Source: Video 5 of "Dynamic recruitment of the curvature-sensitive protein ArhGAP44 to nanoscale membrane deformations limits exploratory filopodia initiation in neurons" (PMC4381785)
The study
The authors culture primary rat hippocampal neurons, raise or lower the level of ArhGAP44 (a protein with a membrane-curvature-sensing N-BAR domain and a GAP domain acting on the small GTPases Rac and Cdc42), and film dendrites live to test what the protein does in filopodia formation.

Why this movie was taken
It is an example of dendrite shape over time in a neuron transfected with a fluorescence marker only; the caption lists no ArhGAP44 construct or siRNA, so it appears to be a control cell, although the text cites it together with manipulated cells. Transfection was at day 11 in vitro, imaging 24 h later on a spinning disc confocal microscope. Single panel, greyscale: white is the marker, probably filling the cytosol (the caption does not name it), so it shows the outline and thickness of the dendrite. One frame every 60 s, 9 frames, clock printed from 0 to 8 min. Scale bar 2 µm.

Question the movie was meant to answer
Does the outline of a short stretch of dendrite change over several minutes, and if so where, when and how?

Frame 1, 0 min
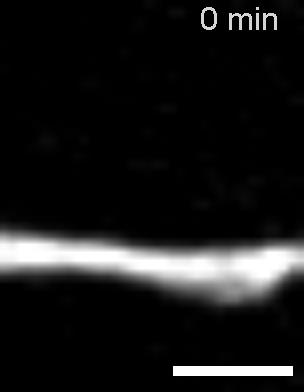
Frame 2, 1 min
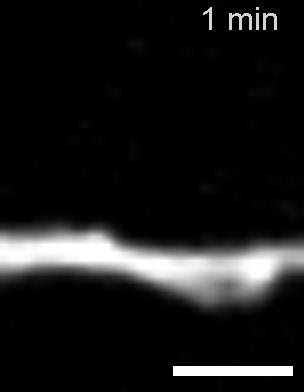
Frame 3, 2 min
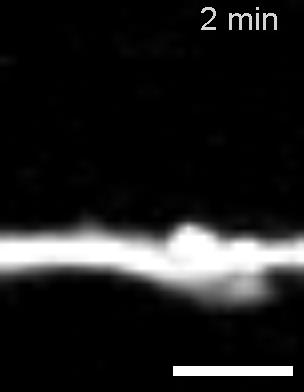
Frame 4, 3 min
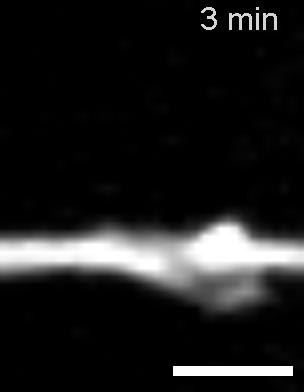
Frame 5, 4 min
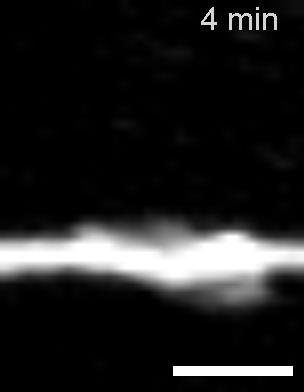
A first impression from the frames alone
The bulge and the opposite knob may fill in turn, like a seesaw across the shaft. Seen, judged by eye: the bulge is fairly well filled at 0-1 min, when no knob is present. It is dimmer and more sharply set off from the shaft at 2-4 min, while the knob is raised and then sinking (dimmest at 3 min, when the knob is large). It refills at 5-6 min, when the knob is almost gone, is intermediate at 7 min, and is dim again at 8 min as the knob re-forms. The notes describe the two structures separately and do not link them. Inference: cytoplasm could be pushed sideways between the flanks by contraction or by actin pressure on one side, the dense microtubule-bearing core could shift sideways, or the dendrite could roll slightly about its axis. If the link is real, the knob need not be a purely local actin outgrowth; part of it could be material displaced from the other flank. Nine frames, small knobs and a clipped shaft make this tentative.

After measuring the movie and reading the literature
Two swellings, but no demonstrated seesaw between them
In a short stretch of one control dendrite, swellings on opposite sides brighten and fade over eight minutes, but they move in opposite directions in only four of eight one-minute steps, so a seesaw is not shown.

The tests that would settle this finding cannot be run: the shaft is saturated in every frame, there is no z-stack and no actin, membrane or microtubule label. What can be tested does not establish a seesaw, and low power means it does not fully exclude one.

One dendrite carries a lasting bulge on its lower flank while knobs come and go on the upper flank. After drift correction the knob is absent at 0-1 min, peaks at 3 min, is low at 5 min and partly returns; the bulge is dim at 3-4 min and brightest at 6 min. That much of the observation holds. But the bulge barely changes when the knob first appears (94 to 91), it is at its early level, not 'dim again', at 8 min, and at 6 min both have risen. Changes are opposite in 4 of 8 intervals and alike in 3.

The main correlation is -0.39 (p=0.29). Against a null reading, 69 of 80 box choices are negative and 6 reach nominal significance; in favour of it, registering on the right-hand shaft turns the value to +0.12. Transfer looks balanced only at 2-3 min (+63k knob, -50k bulge); at 1-2 min it is +120k against -9k. This bookkeeping is limited: at 1-2 min the right end of the shaft brightens as much as the knob zone (about 44%), while the left does not. Focus or tilt is therefore a serious contributor; bulge brightness also follows the sharpness of the left lower shaft edge (r=-0.69).

None of the five other movies opened shows an alternating pair. In Video 6 a two-sided node's flanks rise and fall together (+0.70 raw, p=0.04; registered p=0.06; step-to-step not significant). Video 1, a stable shaft, gives -0.70 even after registration. Negative flank correlation is thus not a signature of paired swellings; sway or core shift may produce it.

The source paper presents this movie as node formation, and Figure 2—figure supplement 3B appears to show the same dendrite with arrowheads on both flanks at different times. It attributes nodes to local acto-myosin patches and shows that 60 s sampling misses short-lived ones. It does not discuss opposite sides. Papers on shaft actin patches and myosin IIB fit local control.

My reading, for this one pair: node dynamics without a fixed link, plus some focus effect (0.65). Focus or tilt as main cause 0.17, core shift or rolling 0.11, transfer across the shaft 0.07. Seen: shapes and intensities. Untested: independence, actin origin, mechanism. As a finding it is ordinary.

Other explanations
1. Focus, height or tilt change as main cause (0.17). FOR: bulge brightness goes with sharpness of the left lower shaft edge, about 1.5 µm or more away (r=-0.69, p=0.04); the knob tends to go with the left upper edge width (r=-0.64, p=0.06); the right end brightens about 44% with the knob zone at 1-2 min while the left does not, as tilt could give. AGAINST: the lower edge does not follow the knob (r=0.13), nor the upper edge the bulge (r=-0.01); blur control leaves r at -0.40; sharply outlined knobs are hard to make by focus alone; width depends on gain and clipping.
2. Sideways shift or rolling of the bright core (0.11). FOR: core centroid moves up 12 px (0.2 µm) from 1 to 2 min and 18 px by 3 min, while the outer bulge edge moves at most 4 px the other way; even a stable shaft (Video 1) shows antisymmetric flank changes after registration (r=-0.70), so sway or core shift occurs in these preparations. AGAINST: a new knob alone moves the centroid; the core also widens 12.6 to 30.9 px; the shaft is clipped.
3. Cytoplasm pushed across the shaft (0.07). FOR: 2-3 min balance (+63k, -50k), 4-5 min reversal. AGAINST: 1-2 min (+120k, -9k); both rise at 5-6 min; both fall at 3-4 and 6-7 min.
4. Contrast with the saturated shaft and knob probably helped the eye judge the bulge dim at 2 and 8 min, where it measures no lower than at 0 min; a contributor, not counted separately.

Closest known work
Nearest, opened: PMC4381785 (source): apparently the same dendrite; nodes on either flank attributed to acto-myosin patches; no link between flanks. What would be left as new is only the flank-to-flank link, which is not demonstrated.
PMC6669925 (opened, passages): actin patches in dendritic shafts, without microtubules, next to the plasma membrane, sometimes at spine bases; compatible with one-sided swellings; no movement of material across the shaft in passages read.
PMC3162601 (opened, passages): myosin IIB inhibition or knockdown makes shaft protrusions form and retract more often, 1-min imaging; no flank coupling in passages read.
PMC7563147 (review, opened, passages): myosin II sets axon diameter by radial contractility; axonal and circumferential, not alternating.
PMC9998662 (abstract opening only): actin regulators of dendritic filopodia.
Seven searches found no paper on alternating filling of opposite dendrite flanks; the search covers titles and abstracts only.

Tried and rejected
Fixed boxes (r=-0.38; deeper box -0.20); left-registered boxes, step differences, circular shifts, other upper-flank windows; 80-box sweep (69 negative, 6 nominally significant); edge-blur control and dropping two frames; right-shaft registration (+0.12). The first idea that negative values in Videos 1 and 2 are simple drift was too strong: in Video 1 they survive registration (-0.70), in Video 2 they weaken (-0.37). The idea that the 45% rise in marker at 1-2 min is knob-specific was withdrawn, since the right end rises as much. The flank measure does detect a visible case (Video 6 two-sided node, +0.70 raw), but its step-to-step value is not significant. Right-edge width was undefined at 1 min.

